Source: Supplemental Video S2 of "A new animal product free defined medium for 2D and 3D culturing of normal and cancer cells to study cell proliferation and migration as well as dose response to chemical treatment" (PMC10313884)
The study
The authors formulate a defined medium with human proteins in place of foetal bovine serum, and test normal and cancer cell lines in it using growth curves, dose response tests, migration assays and time-lapse imaging.

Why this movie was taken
It is one of a set showing different cell lines in routine culture, here untreated human colon cancer CaCo-2 cells on a flat plastic surface in the defined medium. Cells were left to attach for 24 h before filming. The microscope is a HoloMonitor phase holographic system: no dye or fluorescent marker is used. The image comes from the phase shift of light passing through the cells, shown in false colour (no colour key is given; the usual reading is dark for little shift and brighter colours for more, so for optically thicker parts). Very thin cytoplasm gives too little shift to be seen by this method. Single field; stated as one image every 5 min for 72 h, though the file has fewer distinct frames than that implies. No clock or scale bar visible.

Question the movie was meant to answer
How do individual CaCo-2 cells behave over several days in this medium?

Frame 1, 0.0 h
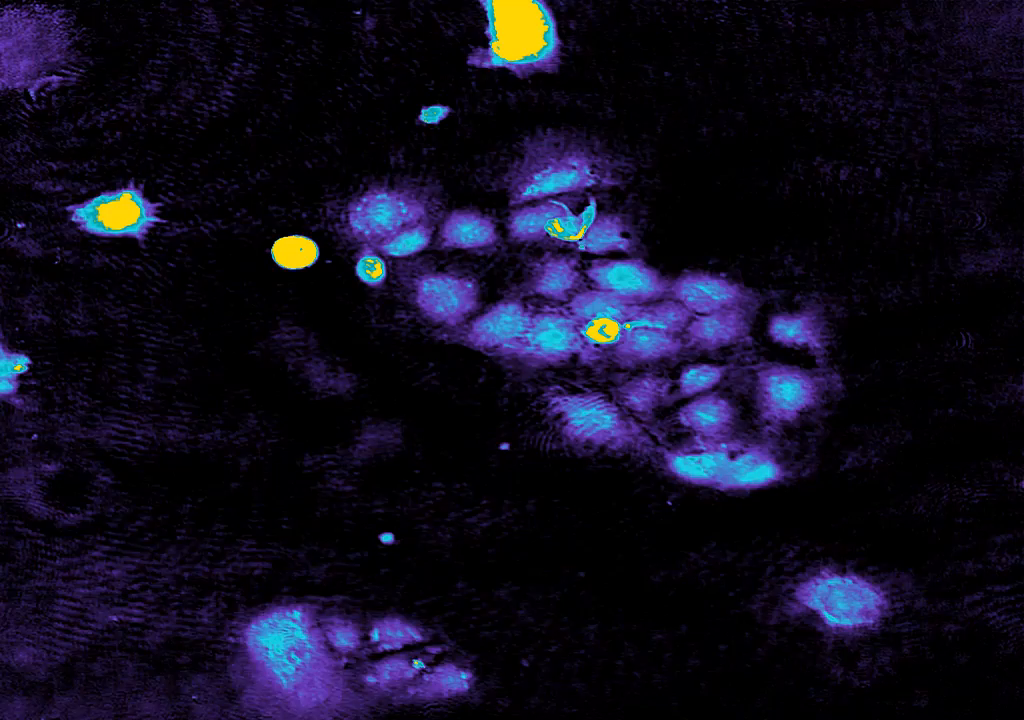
CaCo-2 cells come from a human colon adenocarcinoma but keep much of their epithelial character. In other work, they adhere through E-cadherin and tight junctions, grow as islands, and after confluence slowly polarise into enterocyte-like cells. Attachment, spreading and division depend on integrin contacts and growth factors, which serum normally supports. Here defined human proteins must do that job, and the movie will show whether single cells stay attached, move, divide or die over three days.

After 24 h the cells have attached and begun organising as an epithelium: roughly two dozen lie in one loose island, with a smaller group apart from it and a few cells alone. Each island cell has a thicker centre, probably the nucleus and surrounding cytoplasm, that thins outward, so these cells are well spread. Dark gaps between them need not be bare plastic, because very thin cytoplasm is invisible here. A thick, two-lobed pair at the island's edge may be recent daughters, though two neighbours would look the same.

Other cells are compact and much thicker. One extends short spikes, so it is probably adherent but poorly spread; a smooth, round one outside the island could be in mitosis, loosely attached or dying. Small dense bodies over the island are probably debris or dead cells. Only later frames can separate these possibilities.

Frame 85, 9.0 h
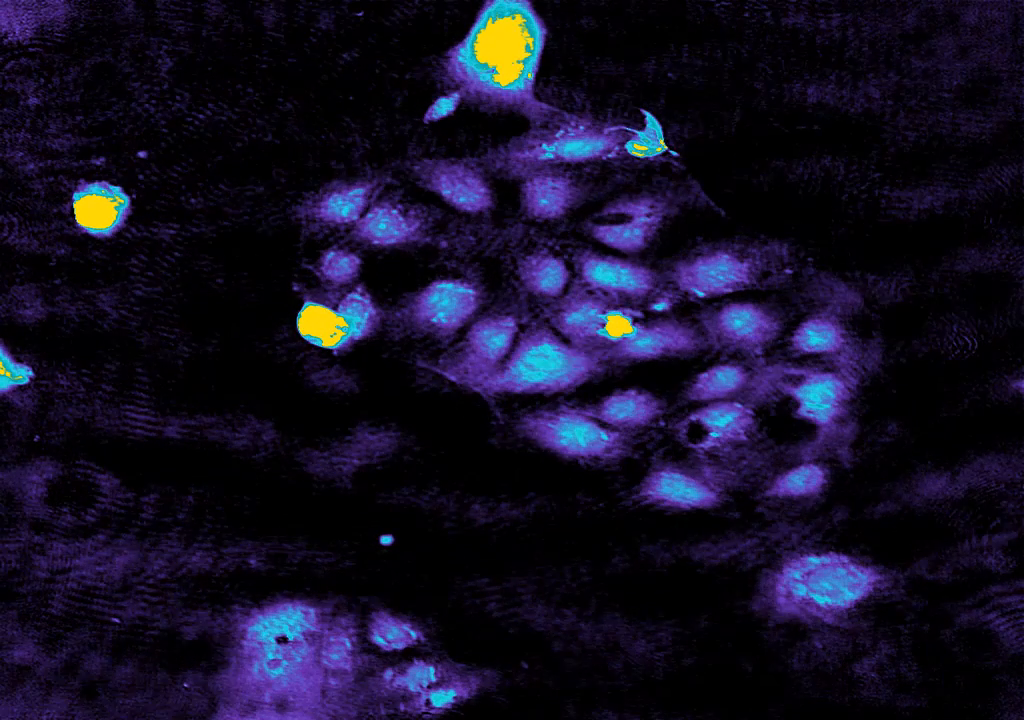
The island expands mainly by spreading. Its cell bodies move apart and its margin advances in several directions, while neighbours stay together, as expected of a cohesive epithelium. Thin lamellae, probably driven by actin and held by integrin contacts, are likely doing the work. Smooth, taut arcs along parts of the margin suggest contractile actin bundles, though actin is not labelled.

Proliferation contributes too. At the island's edge, a spread cell contracted into a thick body by about 3.5 h, split into two by 5.1 h, and both halves were flattening by 7 h, so this was most likely a division. The two-lobed pair has also separated, compatible with daughters but not proof.

One small dense body at this edge flattened within about 3 h, so it was a living cell, not debris as I suggested. The smooth round cell now touches the island but has stayed thick for 9 h, too long for ordinary mitosis; poor attachment, mitotic arrest or slow death remain possible. The isolated spiky cell has rounded, whereas the large thick mass has spread a thin skirt toward the island.

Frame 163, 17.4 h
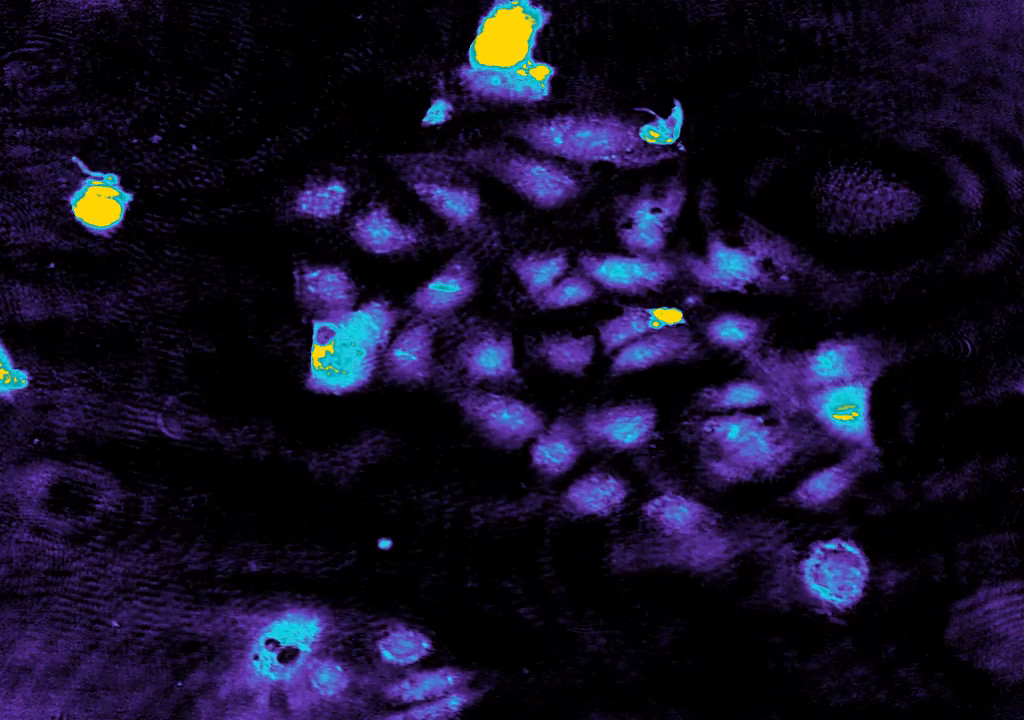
Division now adds visibly to the island's growth. In the interior, a large thickened cell develops two dense regions at 9.6 h and is two cells by 9.9 h. A cell touching the small dense body thickens next and leaves two compact bodies by about 10.8 h. At the free lower margin, a spread cell contracts at 13.5 h, becomes two bodies by 14.8 h, and both have flattened by 16 h. Another, nearer the thick left-edge cell, thickens at 14.6 h, elongates around two dense regions and is two cells by 16.7 h. Mitotic rounding usually comes from loosened adhesion and cortical actomyosin tension. The quick re-spreading shows that attachment still works in this medium, and the daughters stay in the island.

At the right margin, a thickened cell has two dense bars from 16.9 h, probably separating chromosome sets; its thin border has drawn in.

The persistently round left-edge cell has lost height as its neighbour thickened, and the two now form one flatter mass with a dark hole. Late spreading or engulfment by the neighbour now seems likelier than mitotic arrest.

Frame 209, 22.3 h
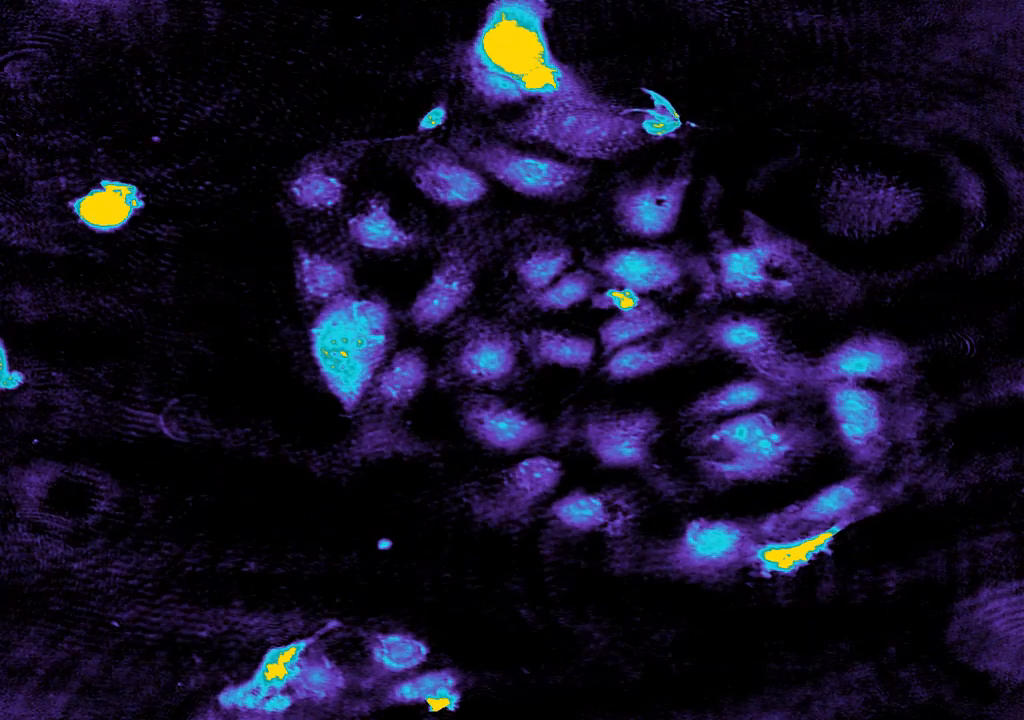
The dividing cell at the right margin starts cytokinesis but probably does not finish it. Its two dense masses part by 17.8 h and a furrow pinches it to a narrow neck at 18.0 h, yet the neck then thickens again. By about 19.5 h the two halves share one outline, and from 20.6 to 22.3 h a single oval body with two thick patches lies below its old neighbour. Furrow regression would leave one binucleate cell; close overlap of two daughters is the alternative. Its thin border refills the notch it had left.

The ring-shaped cell below the right margin contracts suddenly. It is round at 19.1 h, shrinks within the hour leaving thin fibres where its skirt had been, and by 20.4 h is a thick strip tapering along the island's edge. Adhesion to the edge cells probably guided this, although shrinkage during death could look similar. Its thin centre may have been a phase-unwrapping error, not a true hollow.

The left-edge mass has smoothed into one flatter, tapered body, supporting spreading or engulfment without separating them. The large thick mass now reaches the island through its skirt. In the separate lower group, a thick, vacuolated cell contracts within about half an hour near 18.2 h and becomes angular and denser, suggesting failed adhesion or stress.

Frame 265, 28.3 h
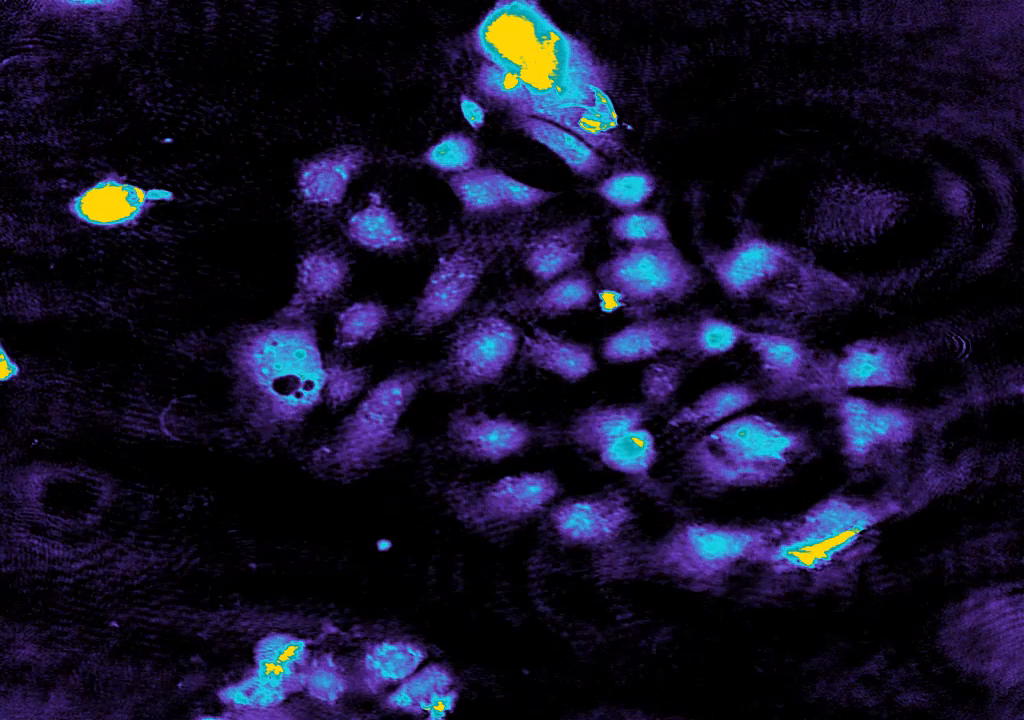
Three neighbouring cells in the island's upper sheet divide within about an hour. Two of them thicken side by side from 25.5 h, each with a dense bar or spot by 26.6 h. The right one splits by 26.8 h and the left one by 27.2 h, giving a compact tethered body, an elongated body that holds one daughter of each, and a fourth cell beside the large mass. As the daughters draw apart, an oval, smooth-edged gap opens between them and the skirt of the large thick mass narrows. Mitotic cells loosen their grip on the substrate while keeping cell-cell adhesion (in HeLa, MDCK and MCF7 cells, PMC10104879), so contraction during division probably explains the gap better than a tear. The third cell, at the end of the gap, becomes two-lobed at 27.4 h and two cells by 27.6 h. All these daughters are flattening by 28.3 h.

Deeper in the island, two elongated cells divide, one by 26.1 h, the other by 27.9 h. A compact daughter of the first lies over a neighbour and flattens by 27 h; by 28.3 h that neighbour has itself become compact.

The thick left-edge body moves outward, spreads a thin skirt and develops enlarging vacuole-like holes, though phase errors could contribute. A smaller cell emerges beside it by 25 h, so overlap may explain part of what I read as engulfment.

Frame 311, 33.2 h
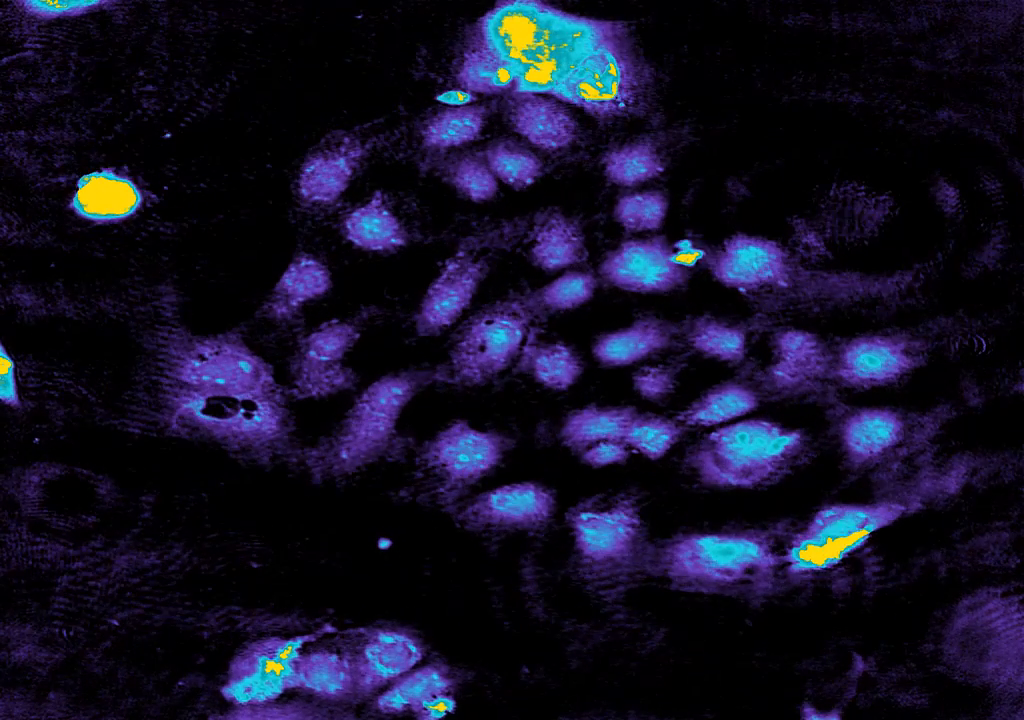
The newly divided cells re-spread and close the gap in the upper sheet. The daughters flatten into it until it is largely shut by 29.1 h, and the elongated body beside it resolves into its two cells by about 30 h, so four cells now lie where two stood before. Recovery this fast suggests that rounding only briefly withdrew the cells' lamellae and that adhesion to plastic and neighbours returned at once. The large thick mass also lowers and widens against the sheet.

Growth continues inside the island. The compact cell that lay beside its neighbour's flattened daughter splits into two small dense bodies by 29.1 h, and both are spread by 33.2 h, so its rounding was mitotic.

The thick left-edge cell moves outward and flattens greatly while its dark holes persist, favouring fluid-filled vacuoles in a living cell over phase error. The isolated round cell extends and withdraws short protrusions, so it still seems active but has not yet spread. The small dense body in the interior jumps between cells, probably as a loosely held dead cell or fragment.

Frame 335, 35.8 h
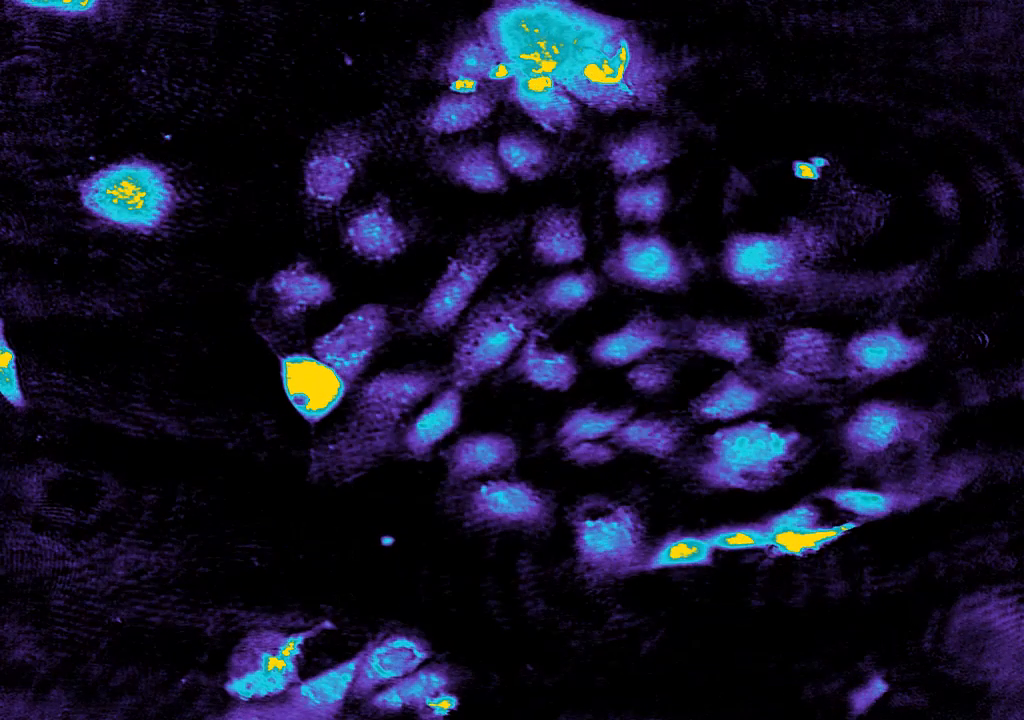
Four cells round or divide almost together at the island's left, lower and right margins. The vacuolated left-edge cell draws in between 34.1 and 34.5 h, first as a thick spindle tethered at both ends, then as a rounded body against its neighbours, still holding a hole. It has not split by 35.8 h, so mitosis is likely, but detachment remains possible.

At the lower right margin two divisions give the row of dense bodies. A cell above the thick strip thickens from 33.6 h and splits by 34.7 h, one daughter moving off around a small hole. The spread cell next to it contracts into a thick spindle at 34.5 h and is two bodies by 35.4 h. Mitotic loss of adhesion with cortical tension fits this speed; the shared timing may be chance.

Near the left-edge cell, an angular cell with separated dense patches pinches to a neck at 34.9 h and is two by 35.1 h. It hardly rounds first, yet the rapid cleavage fits ordinary division.

The isolated cell, thick until about 33.5 h, now steadily lowers and covers roughly half as much area again by 36 h, so it can spread in this medium. The small dense body leaves the visible cells, supporting loosely held dead material.

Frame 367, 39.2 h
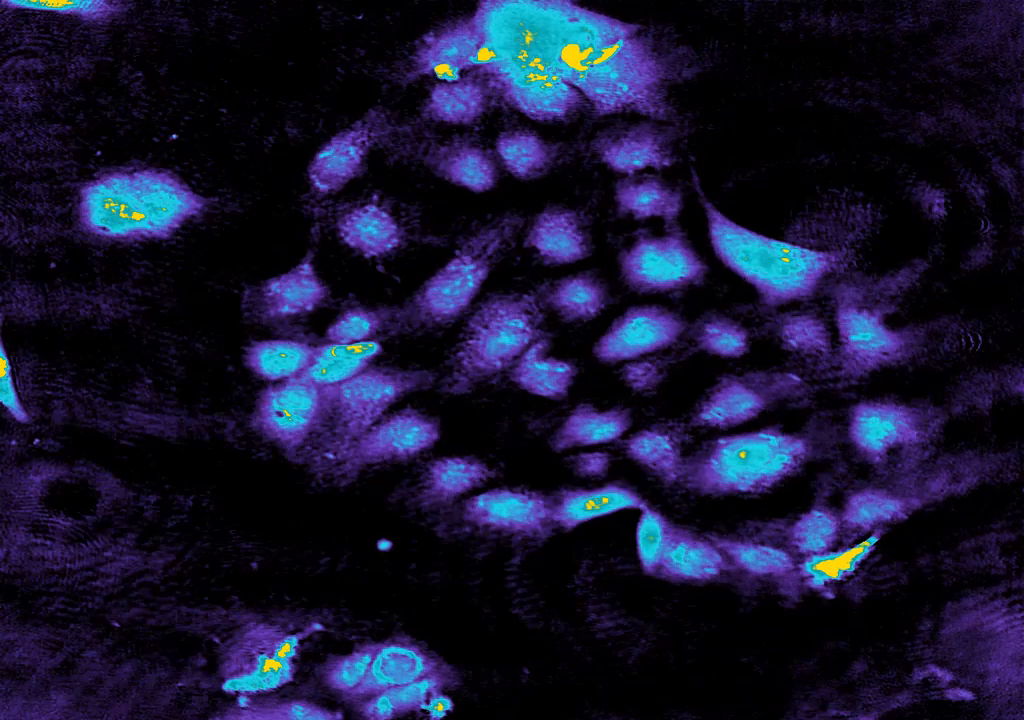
The vacuolated left-edge cell completes mitosis by dividing in three. The single rounded mass becomes faintly three-lobed at 36.2 h and within the next 13 minutes parts into three thick bodies, which then flatten side by side; the lowest keeps the vacuole. The simultaneous split of one mass favours a tripolar division over a hidden neighbour. Tripolar mitoses are known in other colorectal cancer lines such as SW480 (PMC2289843). An adjoining cell thickens, shows two dense bars at 37.7 h and is two cells by 37.9 h, its lower daughter partly overlapping a neighbour.

At the lower margin, the four daughters of the earlier divisions flatten beside the thick strip by 37 h and stay in the sheet. The cell next to them then thickens behind a taut concave edge, holds a dense bar at 38.1-38.6 h, and furrows by 39.0 h. Its two narrow daughters border a sudden notch, because both are still drawn in and not yet spread. The upper-right cell withdraws its thin lamella but stays tethered at its corners, consistent with actomyosin pulling against remaining adhesions, perhaps before mitosis.

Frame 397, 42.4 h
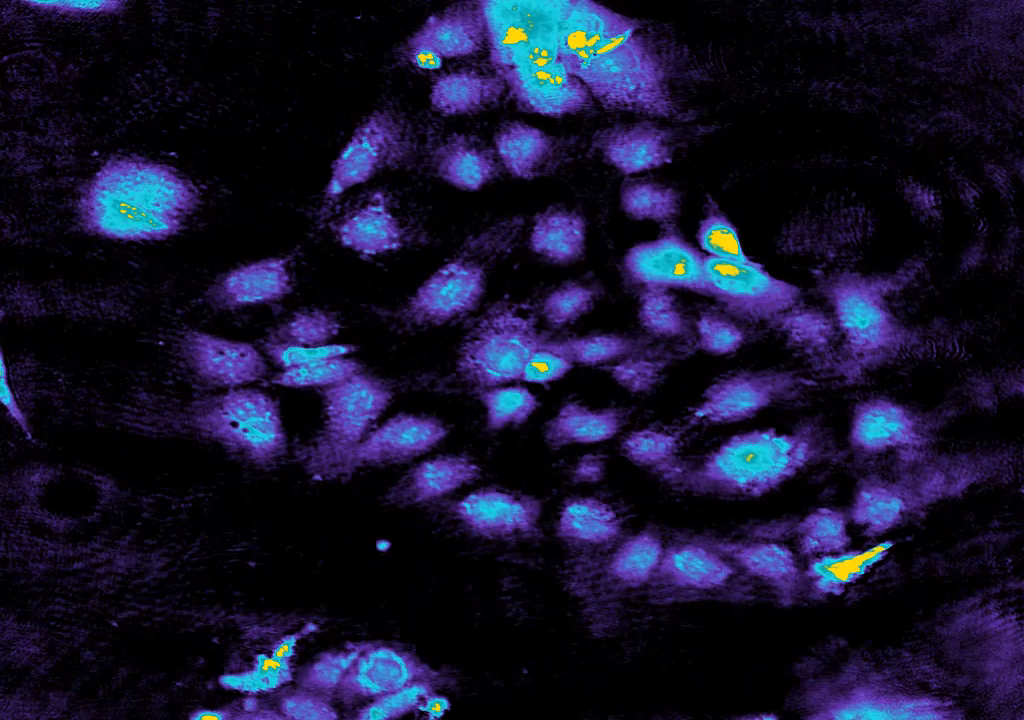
Proliferation dominates this interval, with three likely divisions inside the island or at its edge. The upper-right edge cell draws in and thickens until 41.4 h, splits into two dense bodies by 41.8 h, and the lower one is already re-spreading. Its earlier lamella withdrawal was therefore probably mitotic rounding. The corner tethers look like retraction fibres, which in other human epithelial cells hold mitotic cells down and guide daughters back over the mother's footprint (PMC7614879).

An interior cell compacts at 39.4-39.9 h, gives two bodies by 40.3 h, and both have largely flattened within about two hours. Another, beside a larger neighbour, shows paired dense bars from 41.6 h and two bodies at 42.4 h. It hardly rounds first, and one daughter lies against the neighbour.

The two narrow daughters at the lower notch flatten and close it by about 40.5 h, then a thin lamella advances beyond.

The three left-edge bodies spread outward as separate cells, one keeping its vacuoles, so all products of the three-way division appear viable so far.

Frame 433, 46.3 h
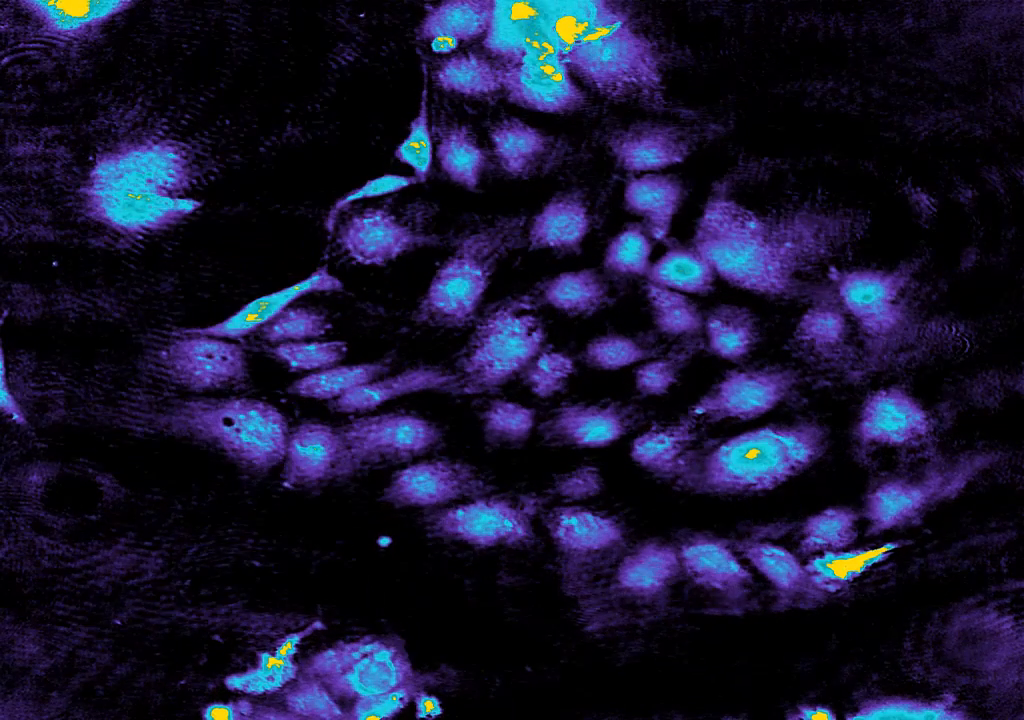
Division continues along the island's upper-left margin, where edge cells enter it as tethered spindles. A spread cell there contracts between 43.7 and 44.4 h into a thick spindle with long tethers, holds separated dense patches by 45.4 h, and is two narrow bodies by 45.6 h. It never rounds fully, but a thickened cell that cleaves within minutes is best read as mitotic. At 46.3 h, the next edge cell toward the left has become a similar tethered spindle; approaching mitosis or a change in edge tension could explain it.

Inside the upper-right edge, a thickened cell shows paired dense bars at 43.1 h, probably separating chromosomes, and two compact daughters by 43.5 h. Both are flatter by 46.3 h, and a small dark gap appears between them. The earlier daughters beside them spread a broad lamella outward.

Near the vacuolated cell, another cell thickens from 44.1 h, fills the adjoining gap, stretches, and has two dense regions by 45.4 h. It is two cells by 45.9 h, one keeping a long tail. This too is probably a division with little rounding, seen before in this island, although two overlapping cells cannot be fully excluded.

